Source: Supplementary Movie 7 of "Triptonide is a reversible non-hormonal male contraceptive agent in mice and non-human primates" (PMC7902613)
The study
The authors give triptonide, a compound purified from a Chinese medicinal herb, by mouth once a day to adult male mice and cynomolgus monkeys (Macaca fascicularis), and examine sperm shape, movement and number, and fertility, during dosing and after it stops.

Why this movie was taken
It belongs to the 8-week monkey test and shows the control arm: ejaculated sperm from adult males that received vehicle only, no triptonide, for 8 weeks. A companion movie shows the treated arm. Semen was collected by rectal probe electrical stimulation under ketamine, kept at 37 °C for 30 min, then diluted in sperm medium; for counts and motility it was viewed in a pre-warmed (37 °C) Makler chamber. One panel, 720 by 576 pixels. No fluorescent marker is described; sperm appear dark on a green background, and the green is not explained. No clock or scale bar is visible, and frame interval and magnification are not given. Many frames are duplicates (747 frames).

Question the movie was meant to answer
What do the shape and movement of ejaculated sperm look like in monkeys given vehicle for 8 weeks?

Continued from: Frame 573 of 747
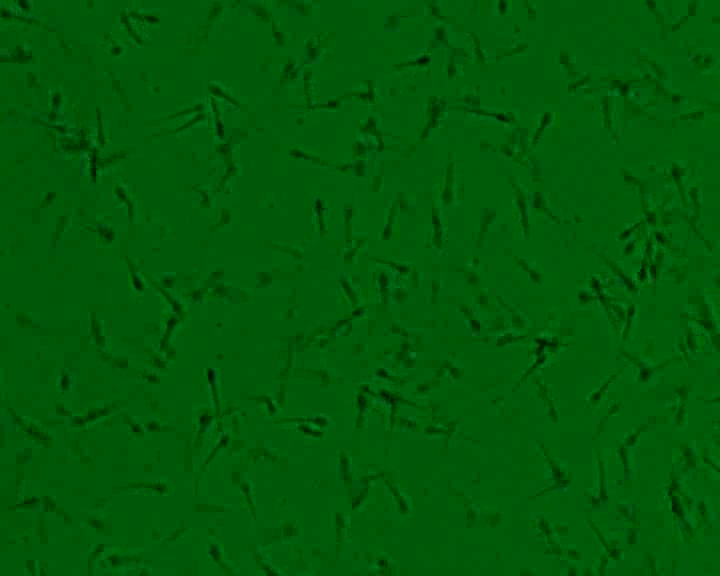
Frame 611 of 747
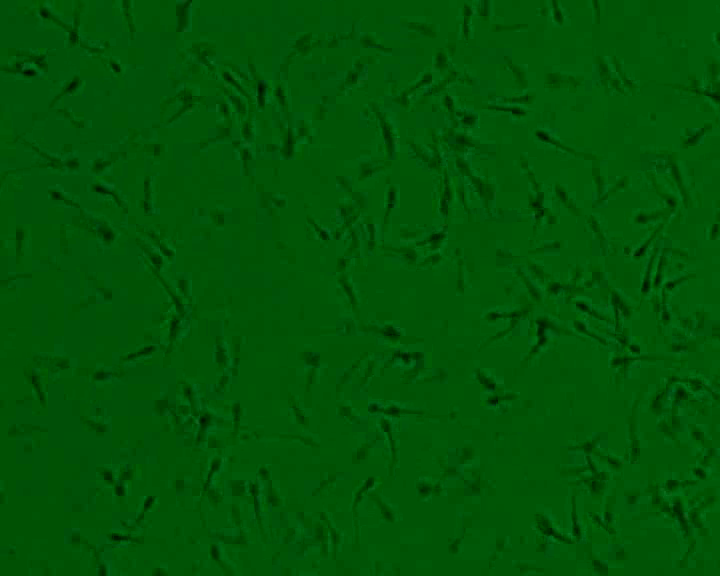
The free sperm keep swimming and swapping neighbours, while the tail-joined group near the right edge shows its structure most clearly. Early on, several sperm there splay outward like a fan, heads free and tails converging on one place; the group tangles midway, then reopens with mostly downward heads and tails still gathered above. Tail contact, either tail to tail or onto mucus or coagulum, remains the best explanation, though some members may have changed.

At upper left, the side-by-side pair stays together and keeps swinging slowly, with thin tails still running toward the anchored sperm at its base late in the interval. This supports a tether. Left of centre, the head-to-head pair keeps its contact throughout while its tails open from about 120 to 140 degrees. One sperm now lies diagonally above the joint and the other, the former hanging tail, below it. Either slow pivoting by weak beating or pushing by passing cells could open the joint.

The right-of-centre knot also lasts, its downward tail now slanting to one side. Fresh swimmers crowd left of the top midline late, with no evident loss of motility.

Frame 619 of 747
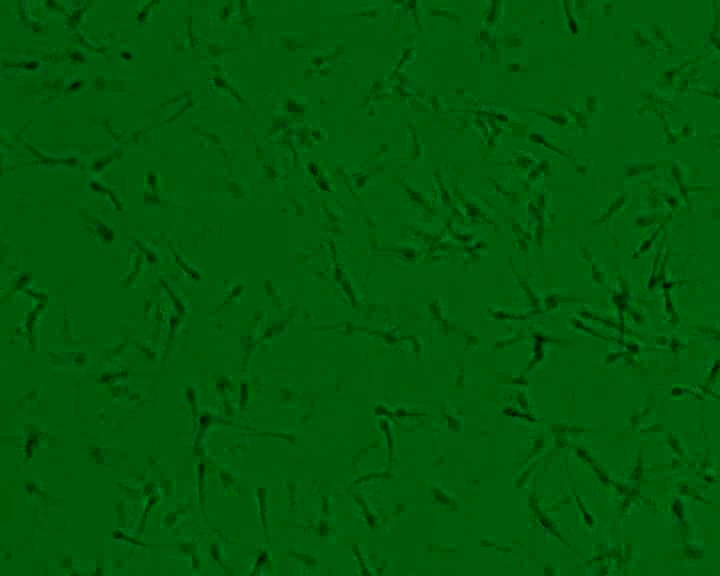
Over this brief interval, the free sperm turn over almost completely while the held cells barely shift, the clearest separation yet between active swimming and local attachment. The fresh crowd left of the top midline scatters within a few frames, so it was a crossing of swimmers rather than agglutination.

Near the right edge, the fan keeps several mostly downward heads, with tails still running back toward one place even as their angles narrow. That strengthens tail contact, with other tails or with mucus, as the link. Right of the knot, two slanted parallel sperm also stay together while an upright cell lies across them, and the knot keeps its downward tail.

The lower-left site gains a star-like outline with a long sideways tail or cell. In the lower-centre pair, the hanging tail gains a sideways hook at its end: probably a flagellar bend, or another sperm lying beneath it. Motility shows no evident decline.

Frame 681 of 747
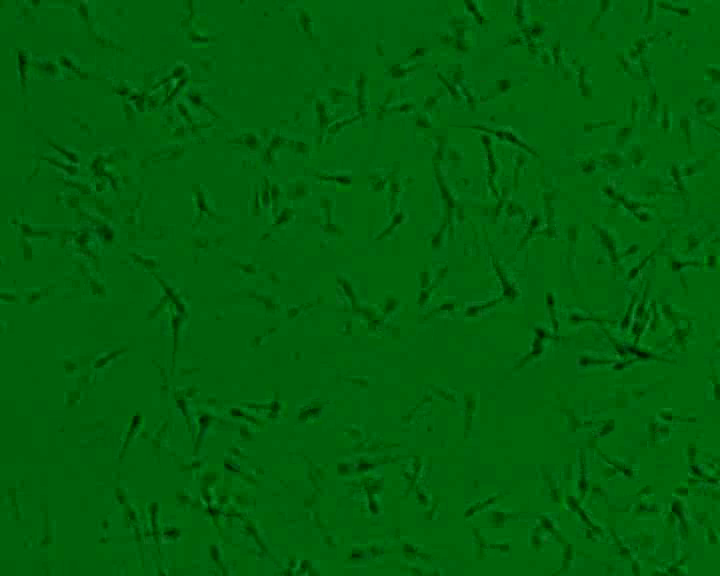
The free sperm keep swimming through a few lasting attachments, and the crowd around the right-of-centre knot swells and clears without becoming general agglutination. Around mid-interval, sperm pack from the knot toward the right edge in a tangle of heads and tails; most then disperse, leaving a compact group beside the knot. There, two left-pointing heads splay apart while their tails run back toward one place, and several head-down sperm lie side by side just above. Two or three head-down sperm remain in that place throughout, shifting only gradually and with long tails running up together, so this is most likely the earlier fan, stretched out and still joined by tails or shared mucus. Some members probably come and go.

Left of centre, the diagonal sperm and its lower neighbour keep their bent contact, now opening past 140 degrees, making this one of the sturdiest attachments. The lower-left upright sperm also stays as its companions change. The lower-centre pair, however, no longer keeps its hanging-tail arrangement and cannot be recognised at the end: it may have separated, swung round or left focus. Motility shows no evident decline.

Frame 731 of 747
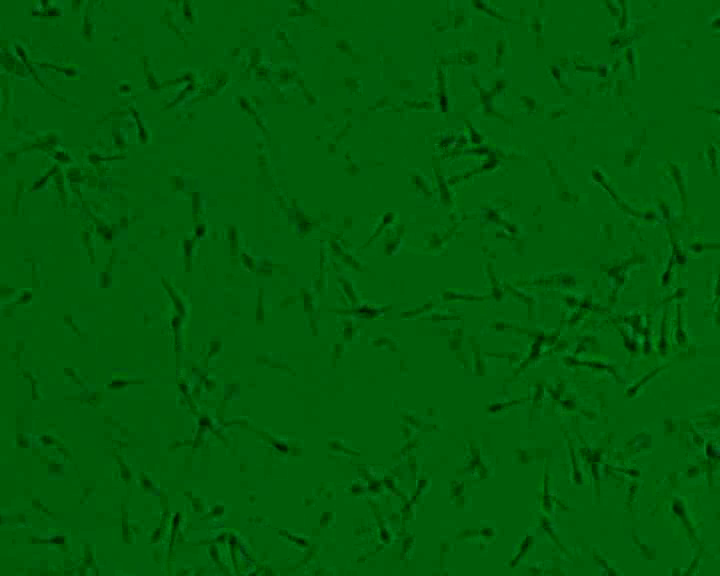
The free sperm keep swimming and changing neighbours, while attachment remains a local property of a few cells. A dense crowd near the lower right edge appears about midway and is gone within a few frames, so it was a gathering of swimmers and not agglutination. Above and left of the knot, an upright head-down sperm and its left-pointing neighbour keep a right-angled contact throughout, rocking slightly, probably stuck together or to shared mucus.

Near the right edge, the two left-pointing heads become hard to separate from passing cells, but head-down sperm above them recur and finish as a wider side-by-side row. Their tails run long and straight up toward one region, and the heads can be followed one by one over several frames as their spacing changes. They are therefore probably separate sperm held by their tails, facing the same way because they pull against the same attachment.

The knot keeps its downward tail, and the bent contact left of centre survives, now nearly straight at about 160 degrees, as does the lower-left upright sperm, now inside a star. Motility shows no evident decline.

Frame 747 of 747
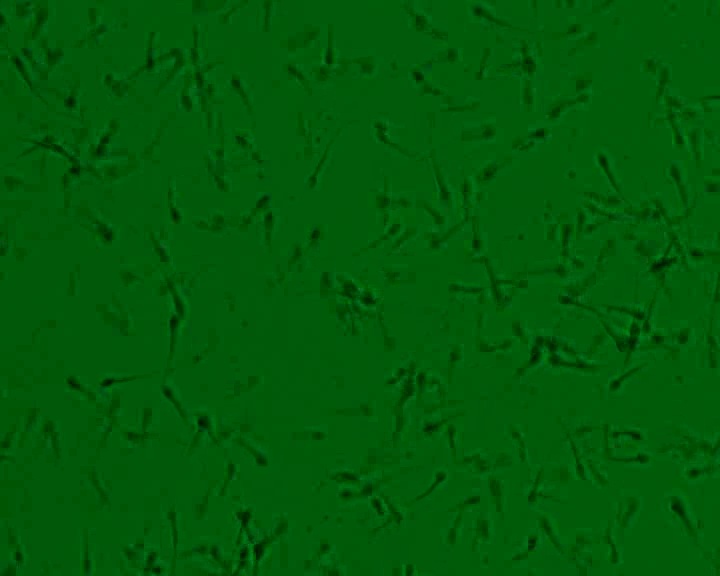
The free sperm keep swimming to the end of the movie, and local contacts still rearrange without becoming general agglutination. Near the right edge the row of head-down sperm closes step by step, then collapses into a crossed group. Neighbouring heads draw together gradually over successive frames while their tails still run upward, as expected of separate sperm swinging inward on a shared tail attachment. Whether the link is the tails themselves, mucus or coagulum cannot be seen.

At the centre, a sideways sperm holds its place until several others converge on it late, probably obstructed or briefly snagged. At left, another sideways sperm edges head-first, weakly propelled or dragging. The bent contact, the lower-left upright sperm and the knot's downward tail all outlast their neighbours.

Overall, this vehicle sample shows mostly motile sperm with an oval head and single tail, a held minority, and no evident decline. Fine flagellar defects, percentages and speeds remain beyond these images.

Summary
Ejaculated sperm swim when dynein, fuelled by ATP, bends the flagellum and pushes the head forward; this mechanism is known from other work, and individual tail waves are not resolved here. At frame 1 most sharply focused cells have a compact oval head and one slender tail. From frames 1 to 69 most sperm change position while a few stay put, so the travelling cells are swimming and not simply carried by flow. This turnover, in all directions, continues at an unchanged pace to frame 747.

About a dozen sperm act as fixed points, a small minority of those in view. The right-of-centre knot and the lower-left upright sperm stay from frame 1 to the end, while neighbours arrive and leave. Left of centre, two sperm stay joined head to head from at least frame 77; their tails open like a hinge from about 40 degrees to about 160. Upper-right crowds gather and loosen around frames 363–401 and 477–501. Near the right edge a fan of sperm with converging tails builds from about frame 487, is clearest at 551–587, and probably continues as the row that closes at 731–747. Local contact never became general agglutination, and motility showed no evident decline.

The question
This movie answers the question partly. Ejaculated sperm from this vehicle-treated monkey mostly have an oval head in line with a single straight or gently curved tail (frames 1, 205, 425 and 573), and most free cells move actively in many directions. The change between frames 1 and 69, and the brief interval from 611 to 619, show the contrast between swimmers and held cells best. Fine defects of the acrosome, midpiece or axoneme, percent motility, speed and beat pattern cannot be judged without higher magnification, scale and frame timing. In the companion 8-week triptonide movie, nearly every sperm stays in place for the whole clip, so the swimming seen here is the feature that differs. One field cannot represent all control animals, and frame timing is not given for either movie.

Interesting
1. Durable anchors have reversible company. A few heads probably adhere to glass, mucus or coagulum and obstruct passing swimmers. I am fairly sure of the anchoring, but not of its cause. Single-cell tracking in coated and uncoated chambers, with washed and unwashed semen, would test it.

2. Some groups near the right edge are probably joined by their tails (frames 487–747), and two side-by-side sperm at upper left seem to swing on a similar tether (frames 511–619). Shared mucus, antibodies or surface stickiness could cause this. My confidence is moderate: separate heads can be followed over many frames, but the link itself is not resolved. High-speed imaging at several depths, antibody tests and enzymatic removal of coagulum would separate these.

3. The broad-headed form left of centre is best read as two sperm stuck head to head, because two tails fork from it and later swing apart (frames 77, 205, 425, 573 and 747). Head-to-head sperm agglutination is reported in many mammals [PMC7463926]. I am confident that the joint lasts, but not whether the cells bind each other or the same patch of glass, or whether weak beating or passing neighbours open it. Viability dye and high-speed imaging of such pairs would help.

